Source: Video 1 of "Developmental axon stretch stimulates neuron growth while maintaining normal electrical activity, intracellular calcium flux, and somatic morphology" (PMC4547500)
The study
The authors culture dissociated embryonic (E16) rat dorsal root ganglion neurons in a bioreactor. Cell bodies sit on a fixed glass coverslip; axons bridge to a movable Aclar film that a stepper motor pulls away. They test whether axon stretch resembles injury, using electrical recording, calcium imaging and cell-body morphology.

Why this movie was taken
It shows a neuron's cell body (soma) held by a whole-cell patch electrode while axons are being stretched. Cultures were first stretch-grown to about 1 mm and rested for at least 24 h. The standard protocol has one minute without stretch, then a step every 10 s, growing from 2 to 10 µm, to 18% applied strain by minute 6; some recordings went further, and which recording this is is not stated. Single greyscale transmitted-light view, no fluorescent marker. The printed clock runs from 0 to 9 min; frames are repeated in the file. No scale bar; the pulling direction is not stated.

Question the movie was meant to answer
What, if anything, happens to the position and shape of the cell bodies and to the electrode's contact during axon stretch?

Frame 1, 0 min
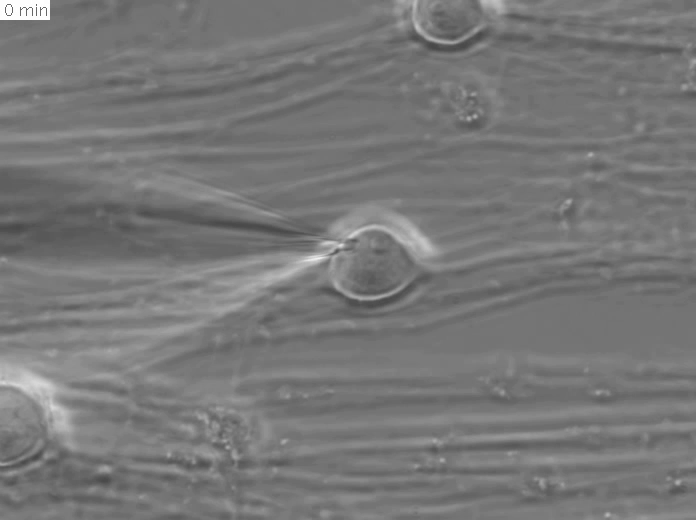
These are sensory neurons from the dorsal root ganglion, whose job is to carry impulses along long axons. Here their somata sit on fixed glass, while axons bundled into near-parallel fascicles run past and between them toward a film that will be pulled away. The pull loads the axons first. Tension should reach a soma only if it passes back along the axon without being taken up by axon elongation or by adhesions to the glass and neighbouring fibres. The soma is also where the recording is made: the patch pipette is sealed to its membrane and opens into the cytoplasm, and that seal usually tolerates little relative movement. The electrode is therefore a sensitive test of whether stretch drags or deforms the cell body.

At 0 min, probably within the unstretched minute if the clock follows the protocol, the patched neuron looks intact. Its soma is plump and smooth-edged, without blebs or obvious swelling, and it tapers on the side away from the pipette, where a process probably leaves. The pipette tip meets the membrane on the opposite shoulder. Two neighbouring somata, partly in view, are similarly rounded and serve as unpatched references. The fascicles look continuous and fairly straight, as expected after earlier stretch-growth, though straightness alone does not measure tension. The granular clusters among them are probably debris or remnants of dead cells.

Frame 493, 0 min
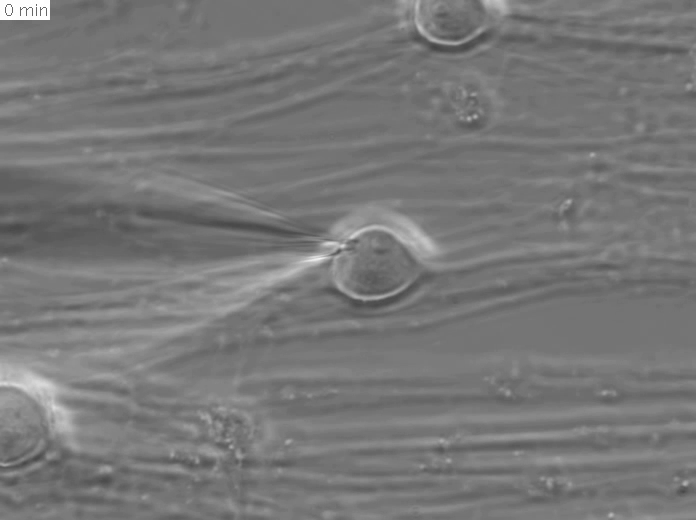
The axons have probably begun to take up the pull, while the cell bodies barely follow. Granules lying on the lower fascicles shift along the fibre axis, toward the side where the patched soma tapers, by nearly a tenth of a soma diameter. The patched and upper somata creep the same way by only a few percent of a diameter, and a granular cluster level with the patched soma hardly moves. Such unequal motion argues against simple stage drift. It fits lengthening axons whose load is partly held by adhesions to the glass and neighbouring fibres, which would shield the soma. The movie does not show those adhesions, and slack being taken up could look the same.

The soma keeps its smooth, tapered outline, and the pipette tip stays on its shoulder, so the contact looks intact, though seal resistance cannot be seen. My earlier guess that 0 min is entirely unstretched is now less secure.

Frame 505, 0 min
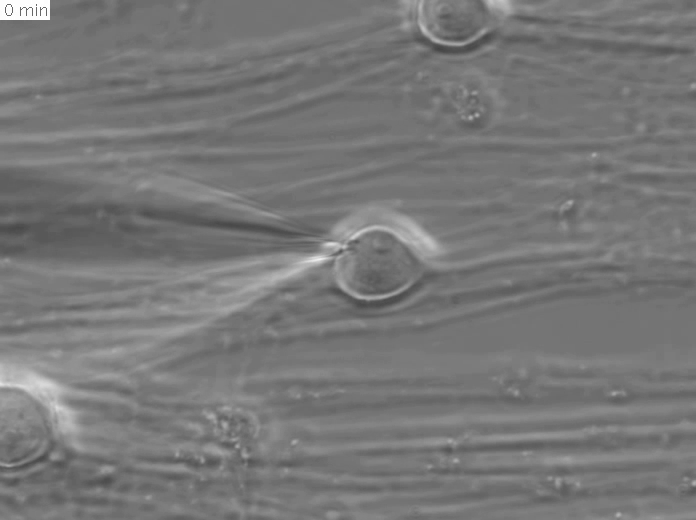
The axons have been drawn farther, and still only a small part of the pull reaches the cell bodies. Granules on the lower fascicles sit another 6–7% of a soma diameter toward the pulled side near the lower-left neuron and 8–9% farther along, as expected if the fibres extend rather than slide as rigid cables. The upper fascicles shift much less, so load or adhesion probably differs between bundles. The whole gain appears in one jump where two pieces of the recording seem to be joined, so it shows how far the axons moved but not how fast.

All three somata follow by only about 2–4% of a diameter. The patched soma shifts a little less than its unpatched neighbours, and its pipette tip less still. Membrane compliance probably absorbs that difference, as contact looks intact and the rounded, tapered outline is unchanged.

Continued one-way displacement makes the simple slack explanation less likely, though it cannot exclude it.

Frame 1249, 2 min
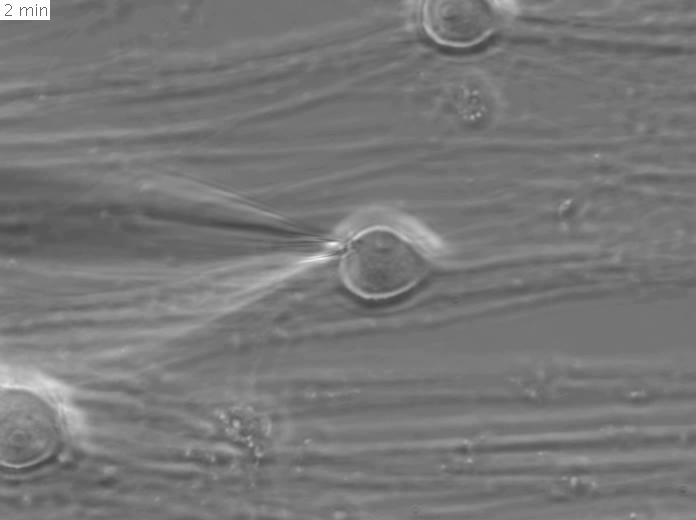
The axons lengthen in discrete steps and then stop. In the lower fascicles, granules creep forward three times, each advance slowing before the next begins, and come to rest late in minute 1; they then stay still as the clock passes to 2 min. Each step is probably one film movement, and the slowing creep fits viscoelastic fibres settling under load; in chick sensory axons, tension likewise relaxes after each imposed strain step (PMC7190353). Granules near the lower-left neuron gain about 14% of a soma diameter and those farther along the pull 18–21%, so these fibres lengthen by a percent or two between those points.

The lower-left soma follows by about a tenth of its diameter, the patched and upper ones by about 5–6%. Probably the lower-left cell is better coupled to these fascicles or less firmly anchored. A particle just beyond the patched soma stays still, which excludes whole-field drift.

The pipette tip barely moves as the patched soma slides away, so strain should concentrate at that small membrane patch. The cell does not move quite as a unit: a dark spot inside it, near the pipette, advances only about half as far as its rear edge, so the electrode probably holds that part back. Contact looks intact, without swelling or blebs.

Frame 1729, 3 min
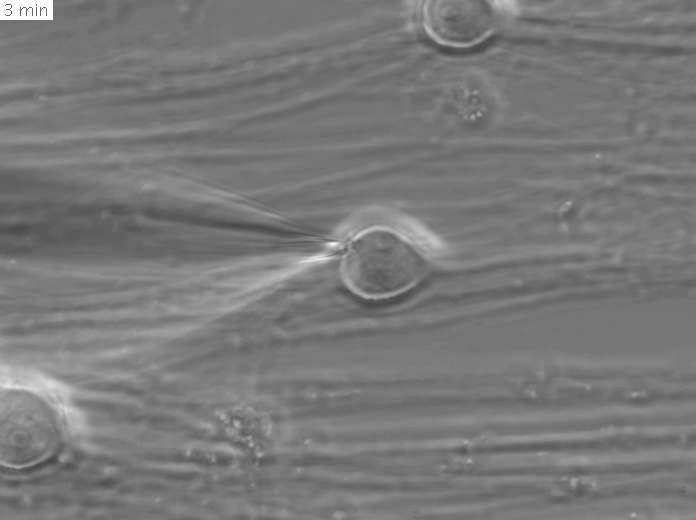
The axons and cell bodies are holding their positions over this interval. Granules on the lower fascicles, which had been advancing steadily, now shift by no more than about 1% of a soma diameter, and all three somata stay put. The granules do not slip back, so the fibres show no recoil here. They are probably held at their new length by the film at one end and adhesions along the way.

The stall is unexpected if the film was still being stepped every 10 s. Either the pull was paused, or the steps were being absorbed by axon farther toward the film. The frames cannot separate these, and they make matching this clock to the standard protocol less secure.

The patched soma keeps its rounded, tapered outline, with no blebs or swelling, and the pipette tip remains on its shoulder. The small displacement already imposed has therefore caused no visible delayed deformation or detachment, though electrical seal quality remains unseen.

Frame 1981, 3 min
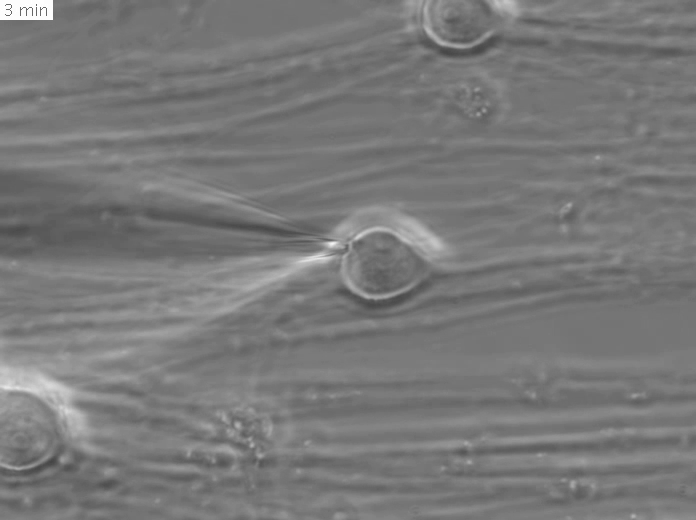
The axons and cell bodies are still holding position. Granules on the lower fascicles and all three somata differ by no more than about 1–2% of a soma diameter, with none of the graded, fibre-over-soma motion that marked lengthening earlier. The fibres carry no steps of the kind seen in minute 1 and show no recoil, so the pull has probably been paused for this stretch of the recording, with film and adhesions keeping the axons at their new length.

The patched soma remains rounded and tapered, without blebs or swelling, and the pipette tip still meets its shoulder. The unpatched neighbours are equally unchanged. A slight shift of the whole field and the altered look of the granular cluster below the upper soma come together at the end of the interval, so both are probably refocusing rather than a cellular change.

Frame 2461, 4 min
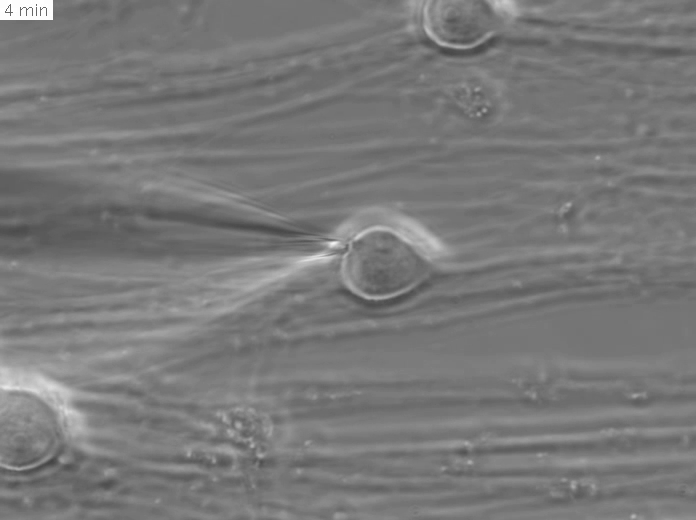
The axons and cell bodies hold position again, with granules on the lower fascicles and all three somata shifting by no more than about 1% of a soma diameter as the clock passes to 4 min. The standstill has now lasted over two minutes of the printed clock.

The fibres neither lengthen further nor spring back. That fits a paused pull, with axons held between the film and their adhesions. Tension may relax inside them as cytoskeleton and attachments rearrange, but this would not necessarily show as movement. Alternatively, steps continue and more distal axon takes up all the extension, although the same fascicles moved readily earlier.

The patched soma keeps its smooth, tapered outline without delayed swelling or blebbing, and the pipette tip still meets its shoulder. This supports mechanical stability after the earlier small displacement, but does not test the soma under fresh load. Slightly clearer fine strands below it are probably a focus effect, not new growth.

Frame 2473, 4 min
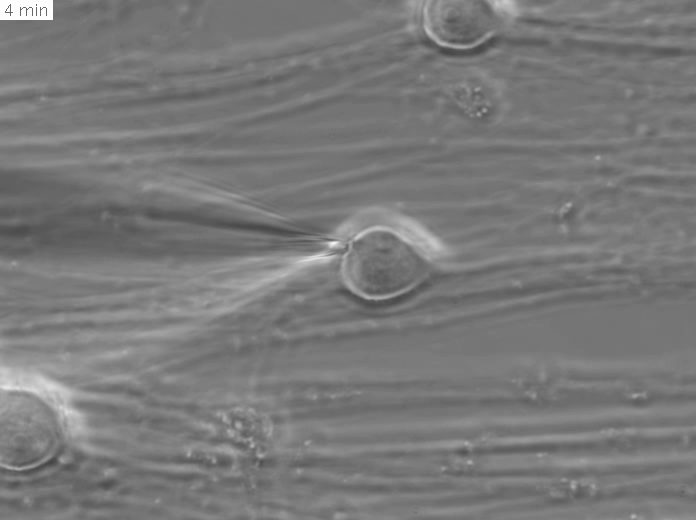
The axons and cell bodies are still at rest. Granules on the lower fascicles and on the fibres beyond the patched soma stay within about 1% of a soma diameter of where they were, and none of the three somata moves. The fibres neither lengthen nor recoil, so they are probably still held between the film and their adhesions. Both views carry the same printed minute, so this adds little to the case for a real pause in the pull.

The patched soma keeps its rounded, tapered outline and the pipette tip stays on its shoulder. No fresh load is visibly reaching the cell, so this supports a stable contact at the displacement already imposed, but says nothing about tolerance of further stretch or about the electrical seal.

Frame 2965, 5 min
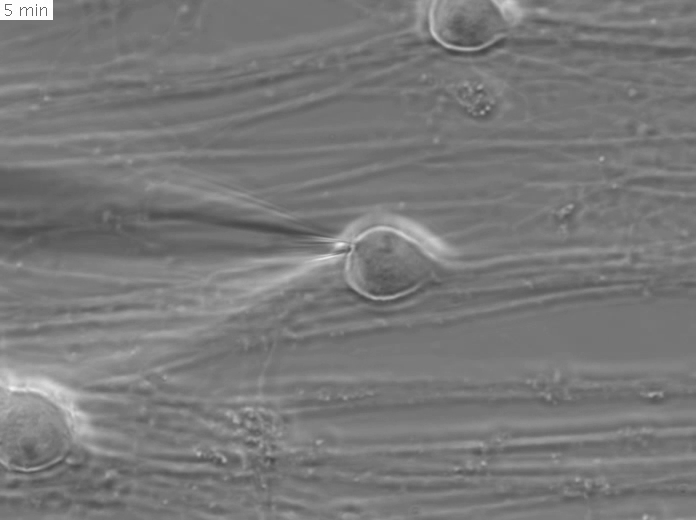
The axons are lengthening again, and the renewed load reaches the somata in the same uneven way as before. Granules on the lower fascicles advance by about 12% of a soma diameter near the lower-left neuron and 16–18% farther along the pull. Nearly half of this appears as a jump at the start, where the recording seems to be joined; the rest comes as three small, evenly spaced advances, each slowing into a hold. Such regular steps are what a stepped film would probably produce, so the earlier standstill looks more like a paused pull than distal axon absorbing every step.

The lower-left soma follows by roughly 8%, the upper by about 7% and the patched one by about 5%, while the particle beyond the patched cell stays nearly still. The patched soma keeps its smooth, tapered outline under this fresh load. Its pipette tip advances less than the rear edge of the cell until refocusing near the end makes it hard to follow. The visible contact persists, and the newly crisp fine fibres reflect that refocusing rather than growth.

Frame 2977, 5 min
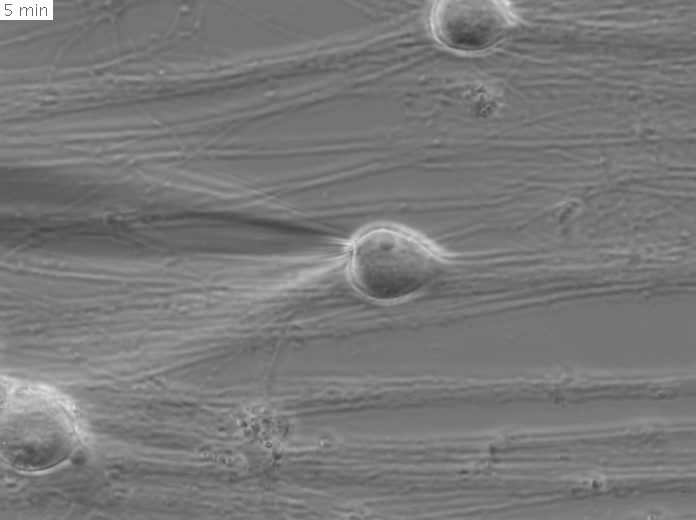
The lower axons have again been drawn toward the pull, by roughly a tenth of a soma diameter. The change falls where the recording is refocused and apparently joined, so it has no visible time course, and how far each soma followed cannot be measured reliably. Nothing here shows whether the fibres moved in one step or several, or whether they then rested.

The patched soma keeps its rounded, tapered outline without swelling or blebs. A dark spot inside it, probably the nucleolus, is now sharper because the focus lies deeper; it was already faintly visible in the same off-centre place, so it gives no sign that the nucleus has been displaced in this interval. The pipette tip still meets the shoulder. Refocusing obscures whether it moved with the cell, so contact looks intact but the electrical seal remains untested.

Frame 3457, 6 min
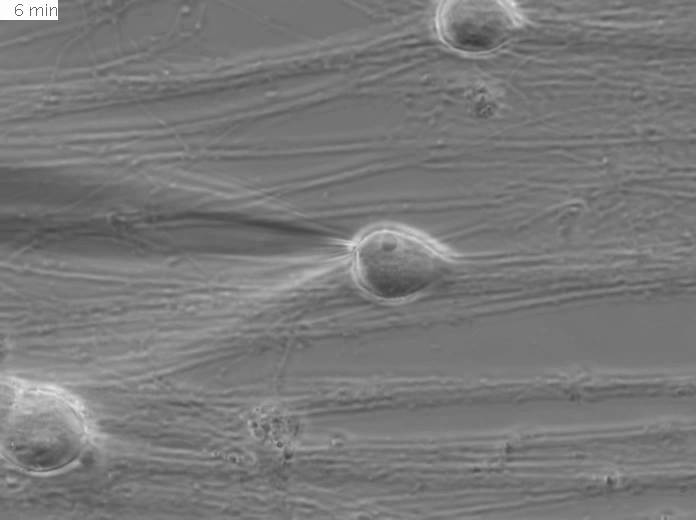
The axons lengthen in regular steps, still passing only part of the pull to the cell bodies. Granules on the lower fascicles make three evenly spaced small advances, each slowing into a hold, then sit farther on after a jump where the recording seems to be joined. In all they gain about 12–14% of a soma diameter near the lower-left neuron and nearly 20% farther along, so the fibres between extend by another percent or two. The lower-left soma follows by about a tenth of its diameter, the patched and upper ones by only about 5–7%. A particle near the patched cell stays put, so this is not stage drift.

With focus now similar in both views, the patched cell is seen to move unevenly. The pipette tip and the nucleolus beside it advance by about 3%, the rear edge by about 5–7% and the flank next to the lower fascicles by about 8%. The cell probably shears or rolls slightly, its electrode side held back while the side against the fascicles is dragged. The soma keeps its taper, without blebs or swelling, and the contact looks intact.

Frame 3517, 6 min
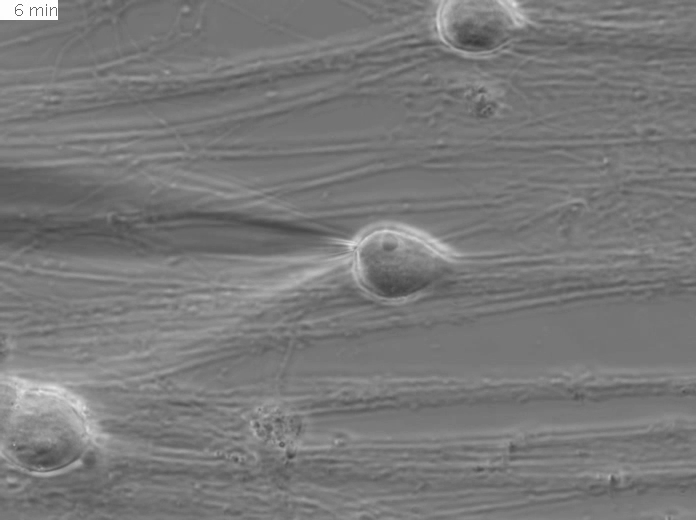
The axons lengthen slightly further, but almost none of this smaller increment reaches the cell bodies. Granules on the lower fascicles advance by about 3–4% of a soma diameter nearer the lower-left neuron and about 6% farther along the pull, keeping the graded pattern of extending fibres. The lower-left soma follows by only 1–3%, while the upper and patched somata move by about 1–2%, close to the limit of what can be judged. None of the fibres visibly recoils. The axons and their adhesions probably absorb this load before it reaches the somata, although a small step or a brief sample of a longer one would look similar.

The patched soma keeps its smooth taper and off-centre nucleolus, and the pipette tip stays on its shoulder with no visible separation. The contact therefore remains mechanically stable after the larger displacement just before, with no delayed swelling or blebbing, but the electrical seal still cannot be judged from the image.

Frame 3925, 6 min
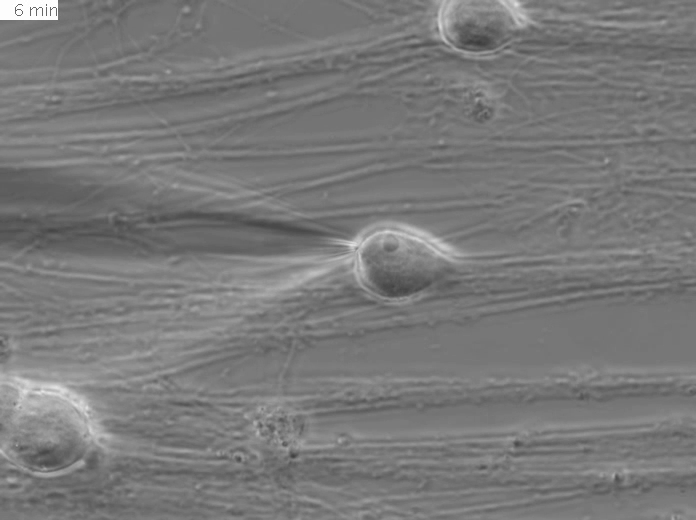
The axons take two more small steps of stretch, with only a fraction reaching the cell bodies. Granules on the lower fascicles rest, advance, rest, advance again and rest, gaining roughly 4–7% of a soma diameter in all. Between the steps they slip back by about half a percent of a diameter, a slight recoil that somata and glass-bound particles do not clearly share. That fits partly elastic fibres pulled by a stepping film, though a small give in their attachments could look the same. The lower-left soma follows by about 3%, and the patched and upper somata by about 2%, close to the limit of judgement.

The pipette tip shifts with the patched soma by a similarly small amount, so no gap opens at the contact. The soma keeps its smooth taper and off-centre nucleolus, without blebs or swelling, although the image cannot show the electrical seal.

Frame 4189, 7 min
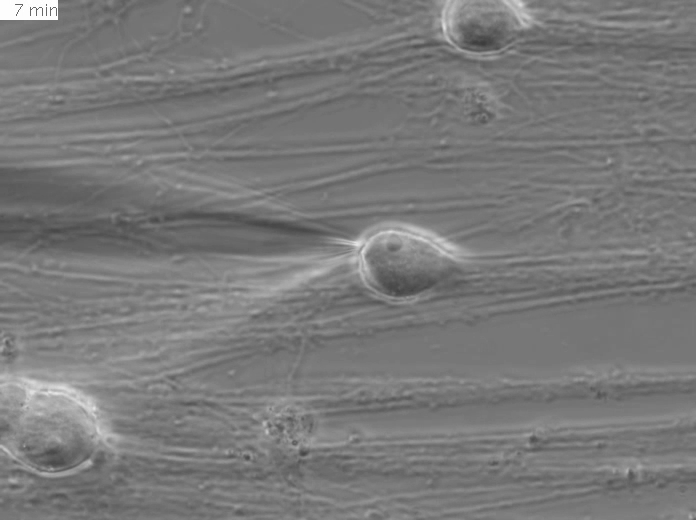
The axons have lengthened again, passing only part of the extension back to the cell bodies. Granules on the lower fascicles are first found farther along after a brief sweep of focus and an apparent join in the recording, then advance in two separate steps, the second as the interval closes. They gain about 11% of a soma diameter near the lower-left neuron and about 15% farther along the pull, so the fibres between extend by another 1–2%. The lower-left soma follows by about 9%, nearly matching its nearest fibres, which supports tighter coupling. The patched and upper somata follow by only about 5%.

The pipette tip and off-centre nucleolus advance less than the rear edge and the flank against the lower fascicles, so the patched cell again seems to be held back on its electrode side rather than shifting as a unit. No clear break opens at the contact. Its taper looks marginally longer, but only within what the focus change could produce. Stretch continuing after the clock reached 6 min suggests an extended recording or different timing from the standard protocol.

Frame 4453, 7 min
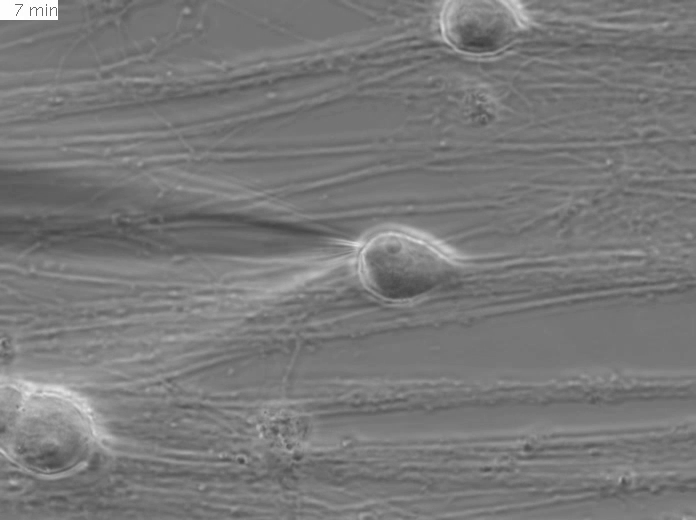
The lower axons now give back some of their extension. After completing one more step they take no further one, and their granules sag backward by up to about 1% of a soma diameter. At the end of the interval they are found farther back, 7–8% of a diameter away from the pulled side. The lower-left soma retreats by about 5%, the patched and upper ones by only 1–2%, and the upper fascicles hardly move along their length. The larger retreat falls where the recording seems to be joined and slightly refocused, so its speed is unknown. The field shifts mainly across the fibres there, which would not produce such unequal retreat along them.

Tension in these fascicles has probably dropped, either because the film eased back or because an attachment closer to it slipped. The frames cannot tell which. Part of the stretch therefore looks elastic, as expected of sensory axons, which behave as viscoelastic solids able to reverse their strain (PMC7190353).

The patched soma keeps its taper and off-centre nucleolus, with the pipette tip still on its shoulder. Visible contact thus survives unloading too, although the electrical seal remains unseen.

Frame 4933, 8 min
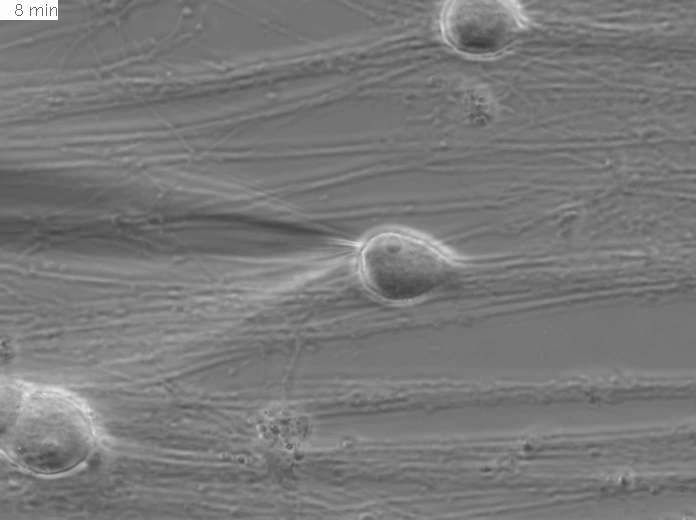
The axons and cell bodies stay in the position left by the last retreat. Granules on the lower fascicles and all three somata stay within about 1% of a soma diameter, with no steps and no further backward trend even as the clock passes to 8 min. The unloading had therefore finished before this stretch of the recording, and the pull is probably paused. A small easing of the film or an attachment slip both still fit, whereas ongoing detachment or active axon contraction becomes less likely. The fascicles remain fairly straight, so they probably still carry some tension, though their stillness cannot measure it.

The patched soma keeps its smooth taper and off-centre nucleolus, without blebs or delayed swelling, and the pipette tip still meets its shoulder. Slight defocus accounts for the softer fibres and the more distinct curved structure beyond the soma. The contact thus looks mechanically stable after both loading and partial unloading, but its electrical seal is not visible.

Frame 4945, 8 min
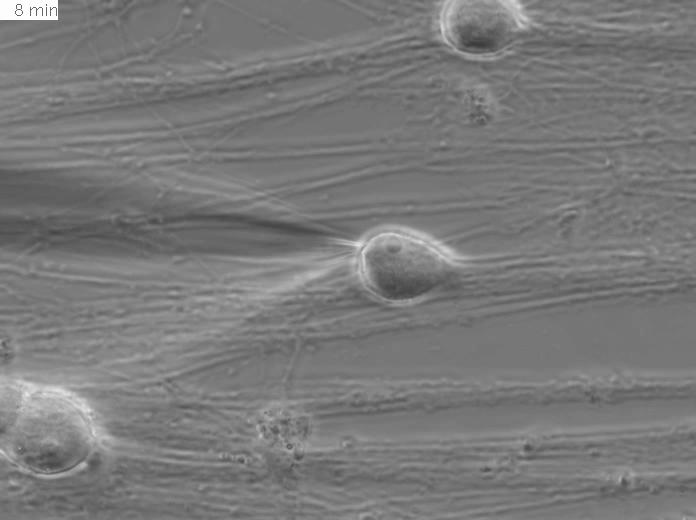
The axons and cell bodies did not visibly change. Granules on the lower fascicles, the fine fibres beyond the patched soma and all three somata stay within about 1% of a soma diameter, so the axons neither take up new stretch nor give back more of what they gained. Film and adhesions probably still hold the fibres at the balance reached after the retreat. Both views lie close together in time, so this adds little evidence that the pull has stopped.

The patched soma keeps its smooth taper and off-centre nucleolus, and the pipette tip still meets its shoulder, so the cell shows no delayed swelling, blebbing or detachment. With no fresh load visible, this shows a contact at rest rather than one under test, and its electrical seal remains unseen.

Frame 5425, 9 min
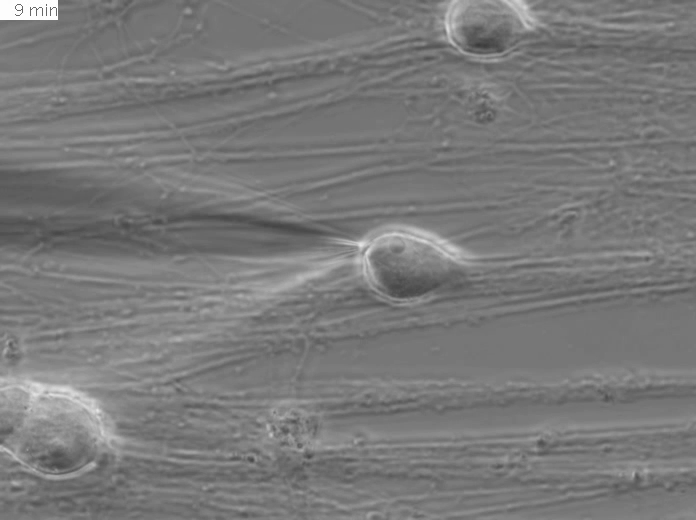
The axons are being stretched again, so the fascicles still carry load after their earlier retreat. Granules on the lower fascicles jump forward near the start, where the recording seems to be joined, then make three evenly spaced small advances, each slowing before the next and none followed by clear recoil. The total is about 12% of a soma diameter near the lower-left neuron and about 15% farther along the pull, so the fibres between lengthen by another 1–2%. This more than recovers the retreat, which argues against a lasting loss of attachment; a brief easing of the film or a small slip both remain possible.

The lower-left soma follows by about a tenth of its diameter, the patched and upper ones by about 6–7%. The pattern has held under repeated loads, probably because adhesions anchor these cells differently.

The patched cell again moves unevenly: the pipette tip advances by about 3–4%, the nucleolus by about 5% and the flank next to the lower fascicles by about 8%. The rear membrane is therefore edging away from the tip, although a pale patch still fills the small space between them and no break is seen. No blebs or swelling appear, and the electrical seal remains unseen.

